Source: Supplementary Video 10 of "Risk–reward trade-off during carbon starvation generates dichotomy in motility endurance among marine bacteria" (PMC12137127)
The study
The authors grow marine bacterial isolates in rich marine broth, wash them into carbon-free medium, and use video microscopy and cell tracking to measure swimming over about 2 days.

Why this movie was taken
It is an example of tracked cells of one strain, Vibrio coralliilyticus YB1 (isolated from corals), after 8 h of carbon starvation. Cells were sampled into a 1 mm deep chamber and filmed at mid-plane by phase contrast, without a fluorescent label. Single panel, grey background; in this study the median image of the video is subtracted before tracking. Coloured lines appear to be the trajectories of individual cells and black numbers their track labels; the colours seem only to separate tracks. General note for the videos: 25 frames per second, shown in real time, ×20, field 0.65 mm × 0.65 mm; any drift is not removed from the video. No clock or scale bar is visible. The file appears to contain duplicated frames (about 347 distinct of 694).

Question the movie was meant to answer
What is the swimming behaviour of cells of this strain after 8 h without carbon, and how does it vary between cells?

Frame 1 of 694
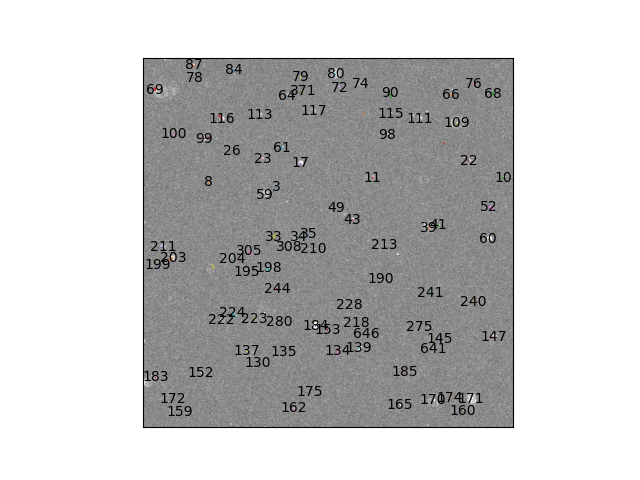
Vibrio coralliilyticus is a rod-shaped, coral-associated bacterium a micrometre or two long. Its type strain carries a single polar flagellum and often swims in a three-step cycle of forward run, reversal and flick onto a new heading (PMC3707849). In vibrios that motor is driven by sodium ions flowing into the cell. Swimming helps such cells find nutrient patches or a coral host, but the sodium gradient must be maintained by respiration. After 8 h without external carbon, these cells have to pay for that from stored reserves or by recycling their own material, so the experiment asks which of them still swim, and how.

The population is now dispersed as single cells through open fluid, with dozens of labelled cells spread across the field and no dominant aggregate. At mid-depth, about half a millimetre from either wall, they should swim largely free of surface effects. Each trajectory is still only a dot, so this frame cannot separate swimmers from cells that merely diffuse or drift. Differences in brightness and sharpness probably reflect depth rather than physiology, and because median subtraction can hide stationary cells, the visible cells are not a reliable count of the whole population.

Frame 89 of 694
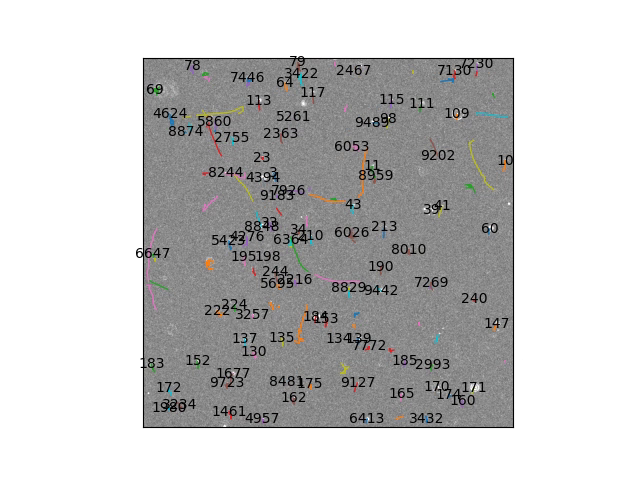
The starved population has now separated into behaviours. Some cells are still swimming strongly, so after 8 h without carbon they can still power a flagellar motor, presumably from internal reserves. They lay down long, smooth or gently curved paths of tens of micrometres to over 100 µm. A few paths bend sharply, including a nearly right-angled one near cell 43, as a reverse-flick would produce, though the frames do not resolve the reversal itself. Several fast runs cover roughly 50 µm in well under a second if playback is real time.

Many others, including cells 43, 117, 147, 190 and 213, shift the same way by a similar 20–30 µm. That shared motion is drift of the fluid or stage, so these cells show little or no net propulsion. A third group makes compact knots or loops, probably from frequent turning or weak, unsteady propulsion. Short tracks alone do not prove poor motility, because swimmers crossing the focal depth are soon lost and relabelled.

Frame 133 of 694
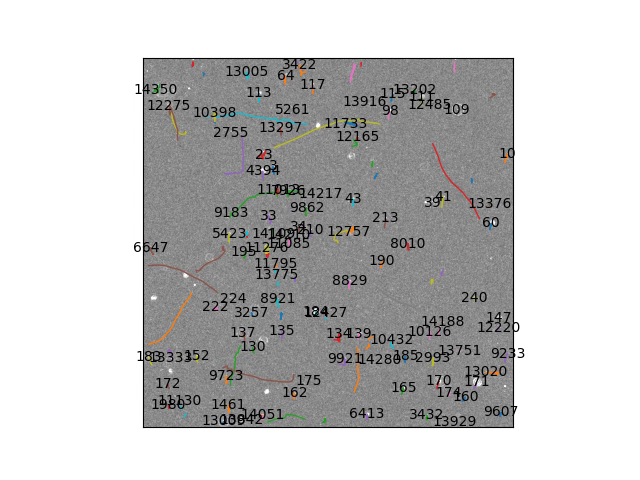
The motile fraction keeps its motors running at high power, and its headings are independent. Cells 9489 and 9589 cover more than 100 µm in opposite directions past each other, so flow cannot be carrying them. Cell 9202 also makes a long, gently curved run. If playback is real time, these cells move at roughly 95–110 µm/s, within reach of the sodium-driven polar motors known in other vibrios. That suggests the sodium gradient is still well maintained in these cells.

Cell 8244 goes through a three-step turn. It reaches the end of a short leg, backs up for about 30 µm almost along its own line, then turns sharply through about 90° and runs straight for some 60 µm. That is the order of a motor reversal followed, at the next switch, by a flick, as reported for this species (PMC3707849). The flagellum and hook are not resolved, so the flick itself remains an inference.

Cells 43, 117, 190 and 213 meanwhile share only a drift of about 10–15 µm, and cell 23 stays in a compact knot. Within the same seconds, then, the population remains split. Paths outlast their labels, so some long trails belong to swimmers already lost to tracking, probably after leaving focus.

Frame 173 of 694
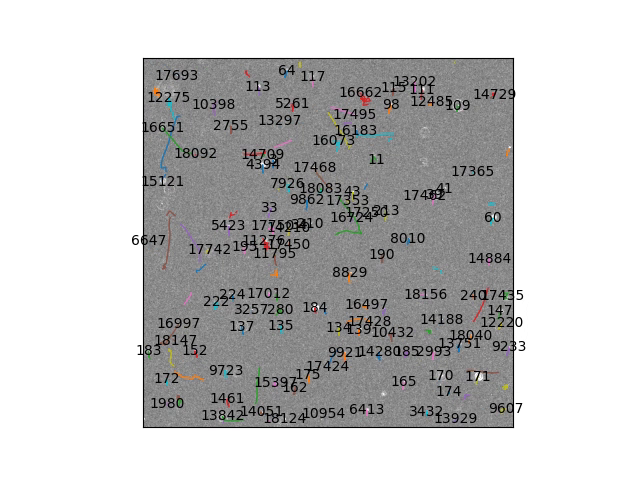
The swimming cells sustain near-constant thrust through this interval, so their sodium-driven motors still seem well powered. If playback is real time, cells 14882 and 15121 travel about 90–115 µm in opposite directions at nearly the same speed, roughly 90 µm/s. Cells 43, 117, 190 and 213 meanwhile drift together by only about 12 µm, so drift adds less than a tenth to the swimmers' speed.

Cell 12757 steers less steadily. It swims a hooked path, turns sharply by more than 90° and runs off partly backward. A reversal with a flick could do this, but its flagellum and any pause are not resolved. Cells 14882 and 15121 also bend near the ends of long runs, so turning probably interrupts swimming without ending it.

My earlier reading of the compact knots as frequent turning needs caution: some, such as the one near cell 12275, sit on diffuse halos, so uncertain localisation of an out-of-focus cell could produce them.

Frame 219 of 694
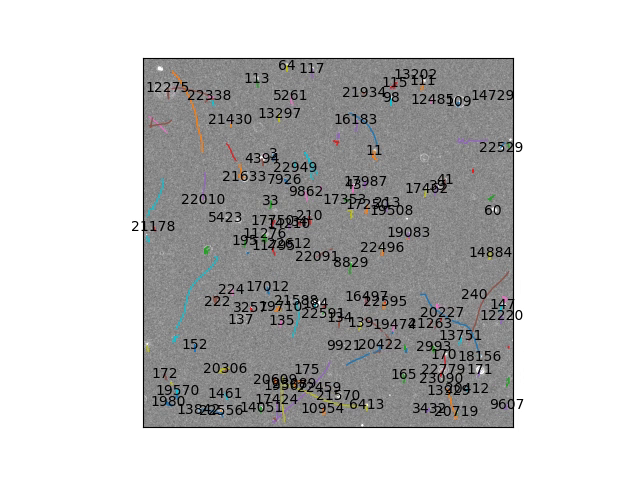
Some starved cells can still switch direction as well as swim. Cell 18040 heads back along nearly the line that label 15182 had just swum and continues past where that trail began, more than 120 µm in all. One cell swims on between the two labels and turns round where the second begins, so they are very probably one swimmer. In related vibrios a forward-to-backward reversal leaves the cell on its old line and the flick comes only at the next switch (PMC4640873), so this is probably motor reversal without a flick. In bacteria generally, switching is triggered by phosphorylated CheY, so this cell probably still has ATP for signalling as well as a sodium gradient for thrust. Cell 17424 instead leaves its line, turning through roughly 140° near the edge of the field, though its label disappears briefly at the turn.

Cell 18156 steers through gradual bends for about 145 µm net, with no obvious stop. Cells 16997 and 17693 travel about 135–140 µm each, in different directions, before tracking loses them, while 43, 117 and 213 only drift 10–14 µm. The duplicated frames make absolute speeds uncertain, but not this contrast.

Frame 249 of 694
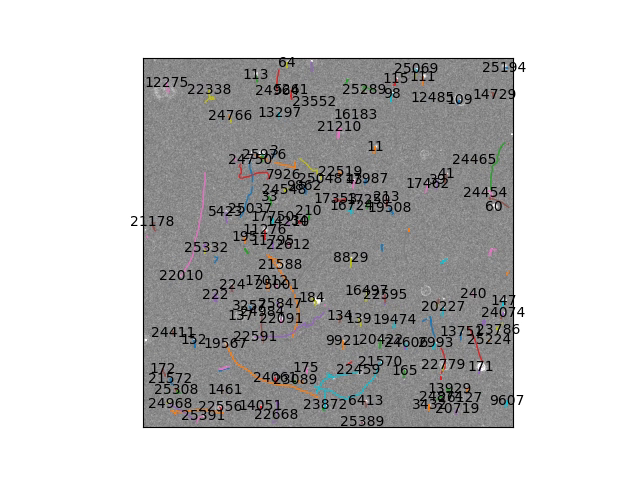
Motile cells differ in how steadily they steer, not just in whether they swim. Cells 22010 and 19567 keep up almost continuous thrust, travelling about 130–140 µm each along smooth, gently curved paths in different directions. Cells 43, 213 and 8829 only drift about 10 µm with the fluid or stage.

Cell 22591 travels nearly as far, but the first part of its path zigzags before smoothing out. Its flagellum may push off-axis, so that the counter-rotating body follows a helix, but noisy localisation of a slightly defocused cell could look similar.

Direction switching also continues. Cell 21588 runs about 100 µm, then backs up some 30 µm close to its own line, as expected when the motor reverses without a flick. Label 24750 appears where 22932 is lost and carries on along its course, so this is probably one cell already about 100 µm into a nearly straight run; the right-angled trail it crosses was left by another cell, 21633. The starved swimmers therefore still seem able to power their motors, and at least one to switch its motor.

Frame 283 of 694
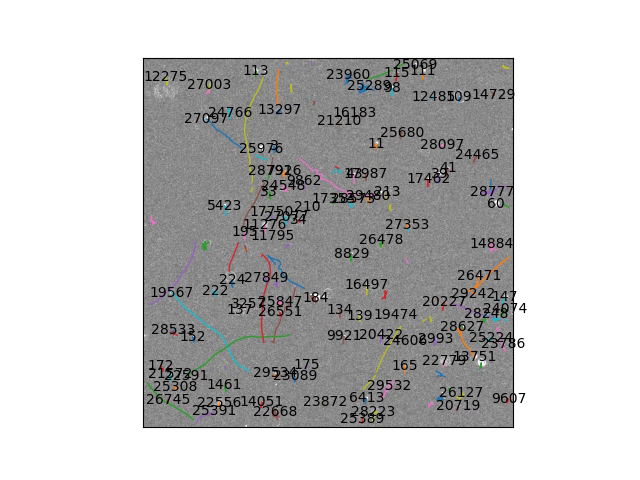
Sustained thrust and steady steering persist in the strongest swimmers, so for these cells neither the energy supply nor flagellar rotation shows a visible lapse. Cells 19567 and 22591 each advance another 130–140 µm or so on diverging courses, roughly 100 µm/s if playback is real time, while cells 43, 213 and 8829 drift only about 7–11 µm. Cell 22591 now runs smoothly well beyond its earlier zigzag. That weakens my suggestion of an off-axis flagellum as a lasting trait; a temporary wobble or poor focus now seems likelier.

Cell 24750 swims on for about 145 µm before its label is lost. Counted from label 22932, it has covered roughly 245 µm without a sharp turn. Cell 21588 instead keeps backing away from its reversal point, about 55–60 µm further, along a kinked path that at first follows its incoming line and then veers off before tracking loses it. It also moves more slowly, near 60 µm/s. The kink could be uneven steering, or focus or tracking error. The swimmers therefore seem to differ in how far they travel between turns, a difference separate from the swimming/drifting split.

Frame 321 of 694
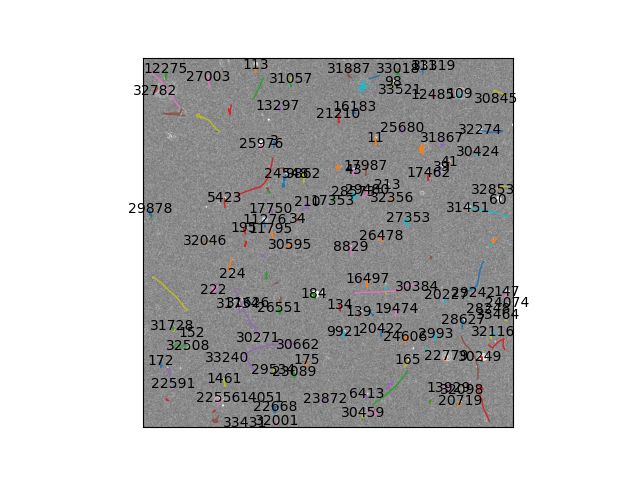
Propulsion continues in the motile fraction, and its best swimmers leave view without first slowing visibly. Cell 19567 is lost on reaching the edge of the field, so its loss says nothing about its energy supply. Cell 22591 goes about 25 µm further, then its label hardly moves. This is not a stop: the label has passed to a drifter, 25308, which had held that spot for more than a second and whose own label vanishes in the same instant. The swimmer itself is probably lost to tracking.

Newly tracked cells swim well: 30384 and 31451 run nearly straight in opposite directions for about 70–105 µm, while 8829 and 213 drift only about 12 µm. Cell 30662 turns through roughly 90° or more along a smooth hook without an obvious pause. Rotational diffusion or uneven thrust could cause that bend; a flick should be sharper. Cell 29532 moves a few tens of micrometres, then heads partly back, probably through motor reversal, and gains little ground before it is lost.

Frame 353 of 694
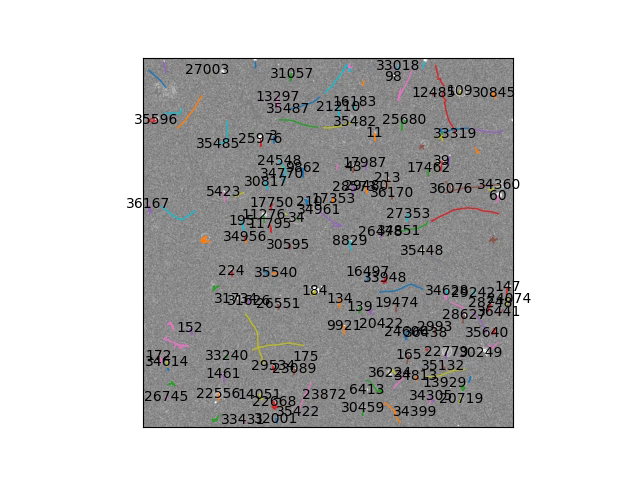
Sustained propulsion still dominates the motile fraction, and some swimmers' runs are longer than their labels suggest. Cell 31451 swims a broad, smooth arc; just after it is lost, 34851 appears near the end of that path and extends it along the same course. Likewise, 35482 takes up the heading of 33806, making about 135 µm together. Each pair is probably one cell relabelled after a brief loss of focus, so counting short tracks would understate how persistently these starved cells swim.

Cell 33319 runs steadily for about 120 µm, roughly 105–110 µm/s if playback is real time, with jagged early steps that then smooth out. Cell 34961 instead turns back at an acute angle and runs off about 50 µm, which fits motor reversal, with any flick unresolved. Cells 43, 213 and 8829 only drift about 6–12 µm. Label 22591 stays nearly still until it vanishes, as expected of the drifter it now marks.

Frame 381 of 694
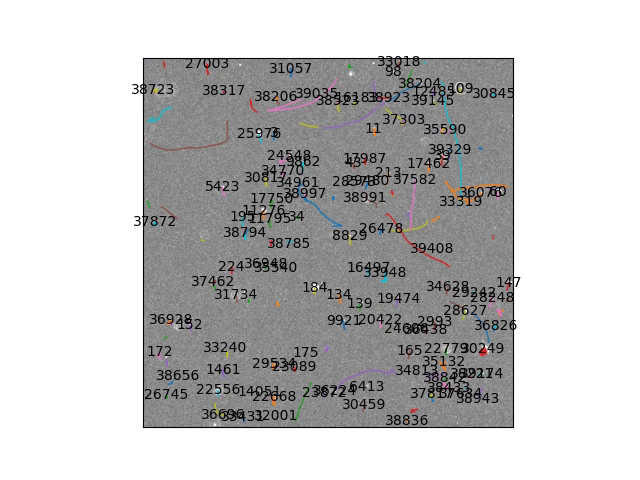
Some starved swimmers keep thrust through a turn and then hold the new heading. Cell 35485 bends through roughly 90° and then swims about 130 µm to the edge of the field. This fits a flick after a reversal, although no backing-up leg is resolved. Cell 36076 swings round a broad U through roughly 90°, pausing in a small knot at its lowest point. It does not retrace its line, so uneven steering explains it at least as well as switching. A trail near 39035, probably begun by 35487, does fold into a narrow hairpin, running back beside its own line for more than 50 µm. That fits motor reversal without a flick, so switching evidently remains active alongside propulsion.

Other cells turn little: 33319 swims about 120 µm further and 35448 makes a smooth path of roughly 140 µm. Cell 35482 extends its broad arc, and 38204 then appears along it, probably the same cell relabelled. Cells 43, 213 and 8829 only drift up to about 10 µm.

Cell 34961 passes drifter 210, bends and slows to roughly half its earlier speed without stopping. The still label 38997 that appears behind it is probably that drifter relabelled. The slowing may be weaker thrust, or swimming tilted out of the focal plane.

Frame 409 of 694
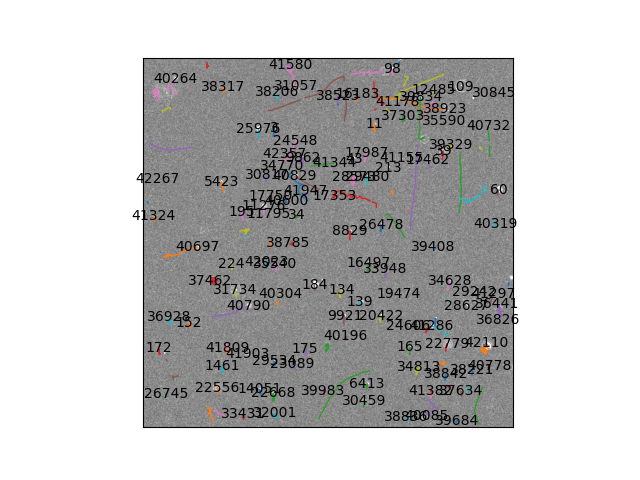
The population still contains cells with powered motors, and the steadiest of them again outlasts its label. Label 39834 hardly moves at first, while it marks a defocused object, then runs about 70 µm. It sets off just as 37582 arrives there and is lost, and takes up the same heading, so no motor has restarted: this is very probably 37582 under a new label, now about 230 µm into a nearly straight run. Cells 40697 and 40790 also start new runs of roughly 50–60 µm in similar directions, whereas 43, 213 and 8829 drift only 8–9 µm.

Cell 38991 makes the wavy trail now beside 17353, some 75 µm of repeated small swings around a steady heading. Off-axis propulsion, with the body following a helix, is possible, but this cell is visibly out of focus, so uncertain localisation is the likelier source of the waves.

Cell 36224 extends a long arc before it is lost. Label 38997 only drifts until it vanishes, as expected if it marks a cell without propulsion rather than 34961's swimmer.

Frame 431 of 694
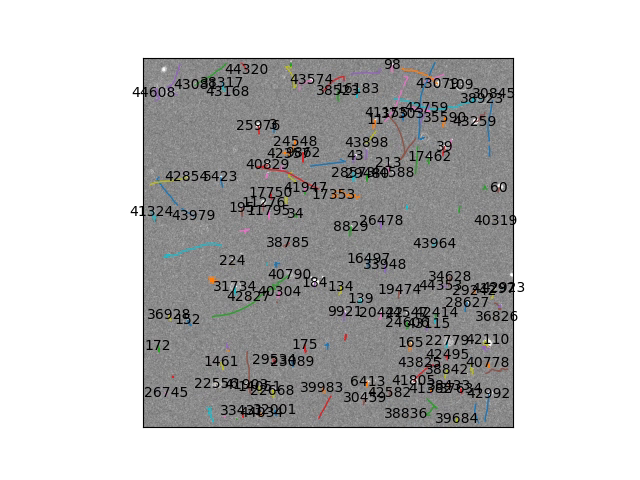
Motor switching still redirects starved swimmers without ending propulsion. Cell 41155 comes in on a leg of about 40 µm, backs up along its own line for roughly 15 µm, then leaves that line at about 40° and swims away for some 65 µm on a gently curving path. The trail therefore forks rather than making a simple V: a reversal first, then a reorientation, the order expected when a flick ends a short backward leg, though the flagellum is unresolved.

Cell 40790 instead holds its course, adding about 90 µm to a smooth arc now near 150 µm long. Cell 42267 is lost, but 43979 takes up the same path; as probably one cell, it also covers about 90 µm. Both suggest roughly 100 µm/s if playback is real time, so thrust is similar in cells with different headings. Cells 43, 213 and 8829 drift only 6–9 µm.

Cell 39834, probably the former 37582, swims on to the field edge, completing close to 290 µm without a sharp turn.

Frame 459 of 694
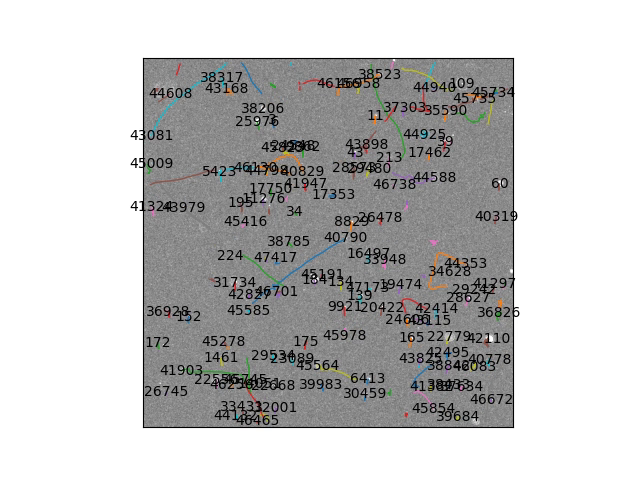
Motor switching can redirect a starved cell more than once in quick succession. Cell 44353 turns through roughly 90° after a short leg, runs about 55–60 µm, turns again through somewhat more than 90° and swims off for nearly 50 µm, with about half a second between turns if playback is real time. In related vibrios, flicks normally alternate with straight reversals, so two such turns need a backing-up leg too short to resolve here, or turns of another kind. Cell 43979 shows a straight reversal clearly: it ends its run, turns back within a step or two and retraces nearly 60 µm along the same line, so its motor has probably reversed without a flick.

Cell 40790 instead shows no turn: it adds about 120 µm on a nearly straight course, bringing its whole path to about 250 µm or more. Cells 41155 and 43081 also reach the field edge. Cell 44588 is slower, covering about 70 µm along a slightly wavy path, so motile cells may differ in thrust as well as turning, though vertical motion could hide some speed. Cells 43, 213 and 8829 only drift about 6–10 µm.

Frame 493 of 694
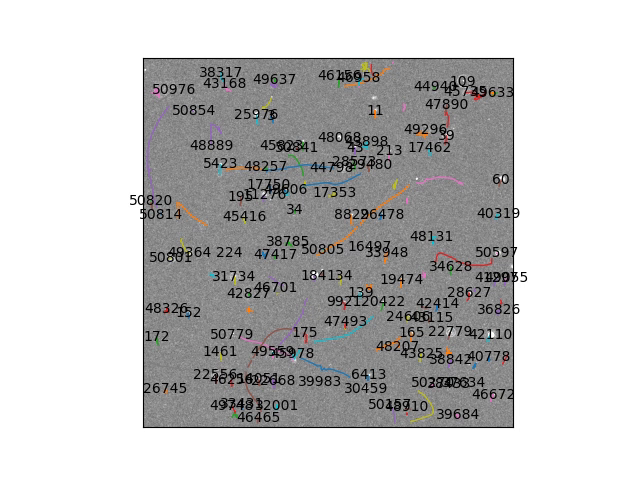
Starved swimmers probably differ most clearly in how often their motors switch, since thrust looks similar across headings. Cell 40790 swims about 140 µm further before tracking loses it, bringing its path to about 400 µm with no sharp turn. Its motor has probably not switched over that distance, perhaps because its CheY-phosphate is low, though chance could also give one long run.

Cell 43979 now completes a turning cycle. It backs up about 15 µm further, turns through about 135° and is soon lost; 49364 then appears ahead on the new heading and may be the same cell. Because this turn follows a straight reversal, it is well placed to be the flick that begins the next forward run.

Cells 44798 and 48149 pass in opposite directions, each covering roughly 100 µm. Label 44798 had marked a drifter until swimmer 46130 reached it, so its sudden start is a label swap rather than a motor switching on. Cell 45745 follows a smooth arc of about 150 µm, probably steered by uneven thrust or rotational diffusion. Cell 43081 curves along the edge of the field for another 130 µm or so before its label disappears. Cells 43, 213 and 8829 only drift about 8–12 µm.

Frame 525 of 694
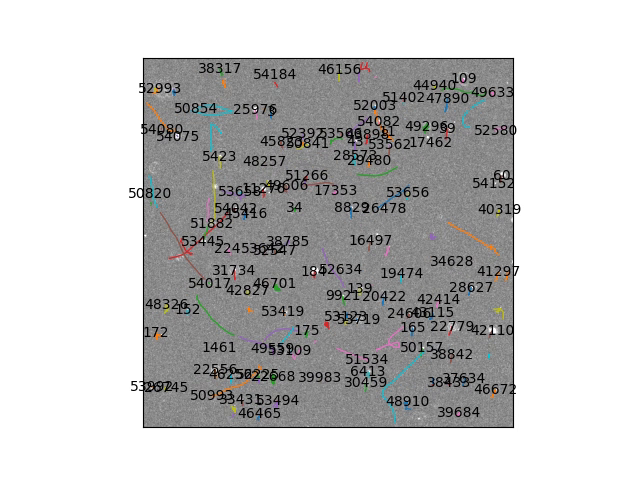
Motor switching in these starved cells now shows up as a clear out-and-back swim. Cell 50854 runs about 65 µm, turns and returns a similar distance along almost the same line, forming a very narrow loop. This fits a motor reversal without a flick. Its two legs take similar times, so it seems to swim about as well backward as forward.

Other cells do not switch over comparable distances. Cells 50814 and 50801 run nearly straight for roughly 120–130 µm each on crossing headings and neither is visibly deflected. If playback is real time, each moves at about 110 µm/s, so thrust remains high. Label 54017 then appears ahead of 50814, probably the same cell relabelled. Cell 50157 bends through about 60–70° and swims on for about 95 µm; a flick or a gentler change of steering could explain this.

Cells 43 and 8829 only drift about 10 µm, so the split between swimmers and drifters persists.

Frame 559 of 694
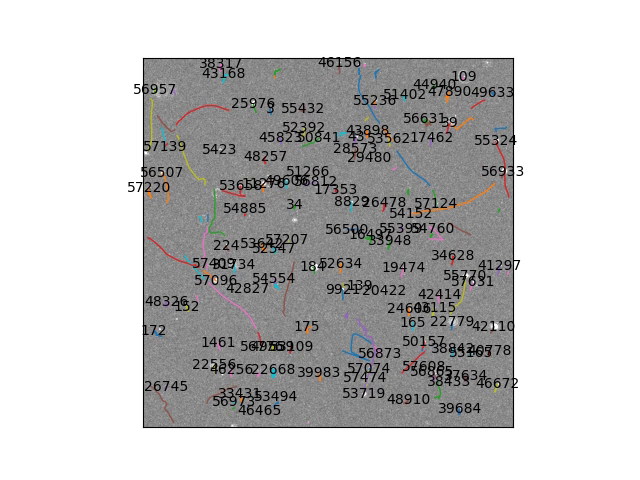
Motors that have reversed keep turning for at least as long as before. Cell 50854 extends its return leg well past its earlier starting point, making an arc of about 100 µm before tracking loses it. At roughly 90 µm/s if playback is real time, this supports my reading that these cells swim about equally well forward and backward.

Cell 51534 now shows switching step by step. It pauses, backs up about 30 µm along its own line, turns sharply through about 80°, and after another 35 µm turns through roughly 100°, ending near its original heading; 56873, just ahead, may be the same cell. A straight reversal followed by a sharp turn is the order of a reverse-flick cycle. The third turn needs a further switch whose backing-up leg is not seen, or a turn of another kind.

Other swimmers hold course. Cell 54152 follows one gentle arc for about 155 µm (roughly 115 µm/s), while 54017, 54042 and 54348 each cover about 95–110 µm on different headings, at similar speeds. Cell 54760 traces only a compact triangle some 20–30 µm across, from frequent turning, uneven steering or defocus. Cells 43 and 8829 only drift about 10 µm, so wandering within the motile group remains distinct from not swimming.

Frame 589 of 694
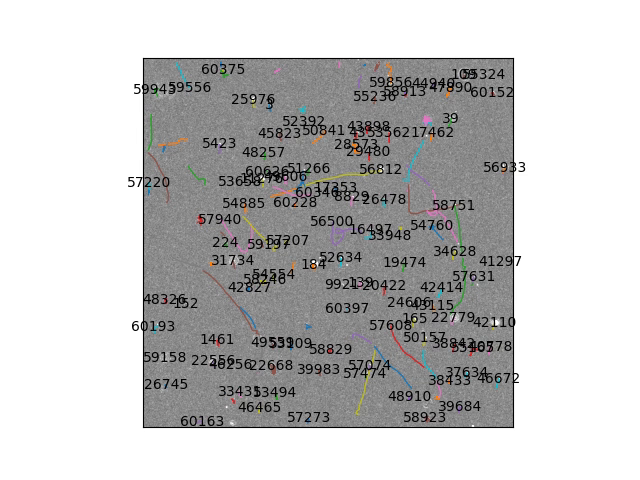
Motor switching seems to vary within a single cell as well as between cells. Cell 54152, which had held one gentle arc, turns through about 90° and swims off for some 40–45 µm, as a flick would produce, though the hook is unresolved. Label 58275 then runs on from near that point and may be the same cell. Conversely, 56873, the possible continuation of 51534's reversal and turns, runs about 75–80 µm nearly straight at roughly 90 µm/s if playback is real time. This tempers my earlier view that switching rate distinguishes cells: chance run lengths could explain much of the contrast.

Cell 57940 swings through roughly 140° and swims out about 65 µm. Its turn is a rounded bend about 25 µm across rather than the sharp cusp left by cells that reversed, so uneven steering fits better than a motor switch. Cells 56812 and 57096 hold course for about 115 µm each, and 58751 probably continues 55770's long arc, so thrust remains high. Cell 56500 only loops within a few tens of micrometres, while 8829 and 39 merely drift about 6–9 µm.

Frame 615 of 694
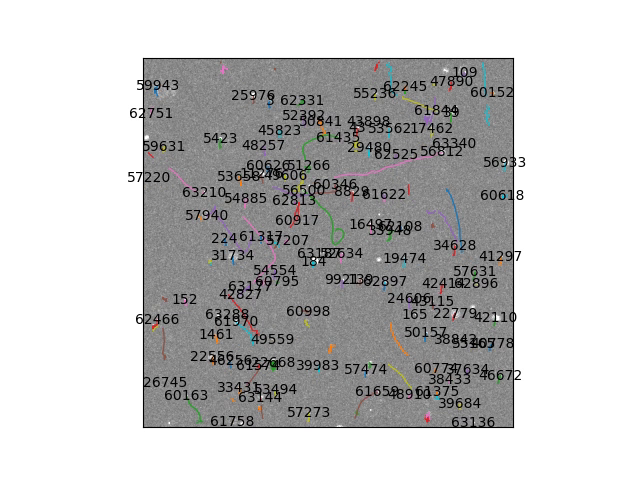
Starved swimmers still pass between confined wandering and sustained runs. Cell 56500, which had been looping within a few tens of micrometres, now leaves the loop on a gently curving path of about 75 µm (roughly 70 µm/s if playback is real time). Its loops were smooth curls, so the confinement was a temporary phase, probably from uneven steering rather than motor failure.

Cell 60917 makes a clearer switch: it moves about 40 µm one way, then retraces about 30 µm along nearly the same line. That fits motor reversal without a flick, after an unusually short run. Cell 57940 slows almost to a standstill at the end of its outgoing leg and leaves at a sharp angle of roughly 120°, which fits reversal with some added reorientation. Cell 61970 appears beside the end of a long straight trail and heads back almost parallel to it; it may be the same swimmer after reversing, but the relabelling leaves this unproven.

Cell 56812 holds a slightly wavy course for another 105–110 µm, faster than 56500, although vertical motion could contribute to the difference. Cell 61435 bends smoothly through roughly 90°, suggesting gradual steering rather than a flick. Cells 8829 and 39 only drift about 10 µm.

